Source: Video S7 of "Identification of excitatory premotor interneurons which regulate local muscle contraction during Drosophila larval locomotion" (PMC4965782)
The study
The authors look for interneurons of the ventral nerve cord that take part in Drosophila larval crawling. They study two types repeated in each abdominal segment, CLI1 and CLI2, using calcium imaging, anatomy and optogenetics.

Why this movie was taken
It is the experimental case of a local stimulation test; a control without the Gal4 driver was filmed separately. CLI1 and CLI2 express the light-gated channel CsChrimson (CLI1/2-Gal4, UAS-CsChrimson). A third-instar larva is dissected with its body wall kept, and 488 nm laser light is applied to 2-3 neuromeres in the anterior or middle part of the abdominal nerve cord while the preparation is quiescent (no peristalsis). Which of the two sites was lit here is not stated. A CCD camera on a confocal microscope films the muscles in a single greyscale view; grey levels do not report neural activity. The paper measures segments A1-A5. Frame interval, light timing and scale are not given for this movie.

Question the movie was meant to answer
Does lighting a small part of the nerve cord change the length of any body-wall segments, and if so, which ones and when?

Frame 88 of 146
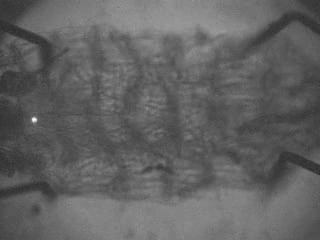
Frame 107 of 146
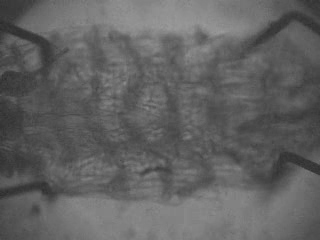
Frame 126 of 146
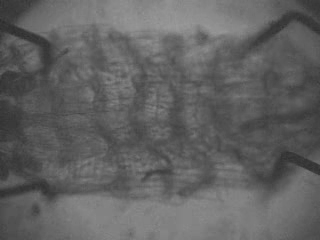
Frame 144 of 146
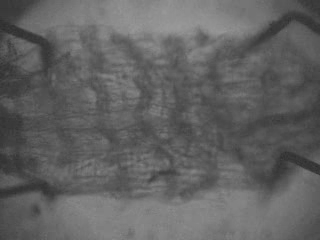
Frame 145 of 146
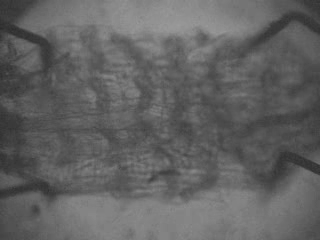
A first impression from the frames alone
Contraction outlasts the light and is then released after a delay rather than decaying at once. The spot is present at frame 99 and absent by frame 103 in these sheets (absent by 101 in my notes), yet border spacing and wrinkles barely change until about frame 112, after which borders begin to slide. Channel closure alone would usually predict prompt decline from light-off, although the frame interval is unknown. A hold followed by release suggests (inference) persistent firing in a recurrent motor network, or a stalled contraction ended by another signal, rather than simple loss of CLI drive. Slow muscle relaxation or friction of the pinned wall could also delay visible movement.

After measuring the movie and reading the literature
Muscle contraction holds briefly after light ends
In one fly larva, the body segments that had shortened stayed almost unchanged for about 0.4 seconds after the light on the nerve cord went off, and then the front of the group lengthened while segments nearer the tail shortened.

Untested first: nothing here records nerves or muscle, there is one larva and one light-off, and no other movie shows light-off in driver-bearing animals. The cause is therefore inferred.

What is seen: light on this larva's nerve cord shortens mid-body segments, and the shortening does not fade when the light stops (1 of 1). The spot fills frames 49-100; Fig. 7's time stamps and the frame-duplication pattern imply 24 frames per second. After light-off most of the wall is nearly still, under 1 px/s, and moves off at about frames 110.5-112, some 0.4 s later, along a sigmoid. The hold is not perfect: two of eight windows eased by about 1.5% during it. The driverless control does not respond at light-on or light-off.

'Release' needs correcting. The tracked stretch was 10% short at light-off and still 10% short at the end. Three of eight windows, in front, lengthened; four, behind, shortened. This resembles a contraction passed tailward, but the onset order does not settle it: the rearmost window shortened before its neighbour, and displacement began at the tail end. The front wall had also been stretched or had slipped, so rear segments could have shortened passively once A2-A3 let go.

Six of eight windows had shortened by 1-3.6% before the light; the strong shortening began within about 0.1 s of it. The preparation may not have been fully quiescent.

Why the delay? Chrimson closes in about 25 ms in cultured cells, so channel closure alone is a poor account. Continued motor drive is my favourite, at about 0.4. Passive redistribution (0.3) and slow decay of drive with muscle tension (0.25) remain open; a normal crawling contraction itself lasts 0.44 s. The first reader's recurrent network is possible but untested.

The paper already says that contraction sometimes continued after the light, citing the 5.0 s still of Fig. 7b, without a count. Fig. 7d, at one-second steps, coarsely plots the shift from A2-A3 to A4-A5. What remains new is sub-second timing in one event. Related work shows that a wave halted by light resumes where it stopped and that dedicated neurons time relaxation. Varying pulse length with nerve recording would show whether the release is locked to light-off. Interest is low to modest.

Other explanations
1) Passive redistribution, about 0.3. The front wall stretched or slipped (A1 reaches about 1.6 in Fig. 7d), and the tracked length never recovered (0.90). When A2-A3 let go, slack A4-A5 could shorten without drive. For: constant total length; front lengthening breaks at about frame 108.5-109, no later than rear shortening (109-118.5). Against: the rear reached 0.80-0.87 of rest. It still needs a cause for the 0.4 s delay. No test on this movie separates it from active contraction.
2) Slow decay of CLI drive plus muscle calcium and tension, about 0.25. A muscle near saturation can wait while drive falls, giving a delay and sigmoid with no recurrent circuit. For: the slow easing of middle windows in and after the light; a normal crawling contraction lasts 0.44 s. Against: rear segments shortened afterwards.
3) A spontaneous peristaltic cycle that happened to end 0.4 s after light-off, about 0.04. One event cannot show locking to light-off. For: pre-light shortening. 
4) Artefact of decoding, drift or focus, about 0.01.

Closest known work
Nearest: PMC4965782 (source, opened): apparently the same recording; reports contraction after light. Left as new: only the sub-second timing (near-hold of about 0.4 s, then sigmoid movement) and the small pre-light shortening, in one event.
PMC4829418 (opened in passages): local ChR2 activation of A27h contracts matching segments in semi-intact larvae; the passages read say nothing of contraction outlasting light.
PMC3247229 (opened in passages): local silencing of motor neurons halts a wave that resumes where it stopped when light goes off; network state survives a pulse, but this is inhibition, not a held contraction.
PMC8134441 (opened in passages): Canon neurons time muscle relaxation in backward waves; inhibiting them prolongs contraction; no light-off test of an excitatory premotor cell.
PMC9199175 (opened in passages): contraction duration 0.44 s in free crawling.
PMC5931537 (opened in passages): Chrimson off time constant 24.6 ms in NG cells.
PMC4637366 (not opened, abstract opening only): isolated-cord waves are about ten times slower than crawling.

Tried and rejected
Image correlation across light-off: steps at frame 101 only because the spot vanishes; tracking with the spot masked was used. Prompt exponential decay from light-off: rejected by fit. Simple elastic return to rest: rejected, because material from x=120 ends 16 px tailward of rest and total length does not recover; recoil to a new, slacker state is not rejected. A clean head-to-tail wave after light-off: not upheld, since 200-240 breaks before 180-220 and displacement starts at the tail end. Strain onset in window 100-140 after light-off: not measurable (interval 93-121), because it creeps throughout. Global drift: control and pins are stable. Light-off in S3 and S4: absent.

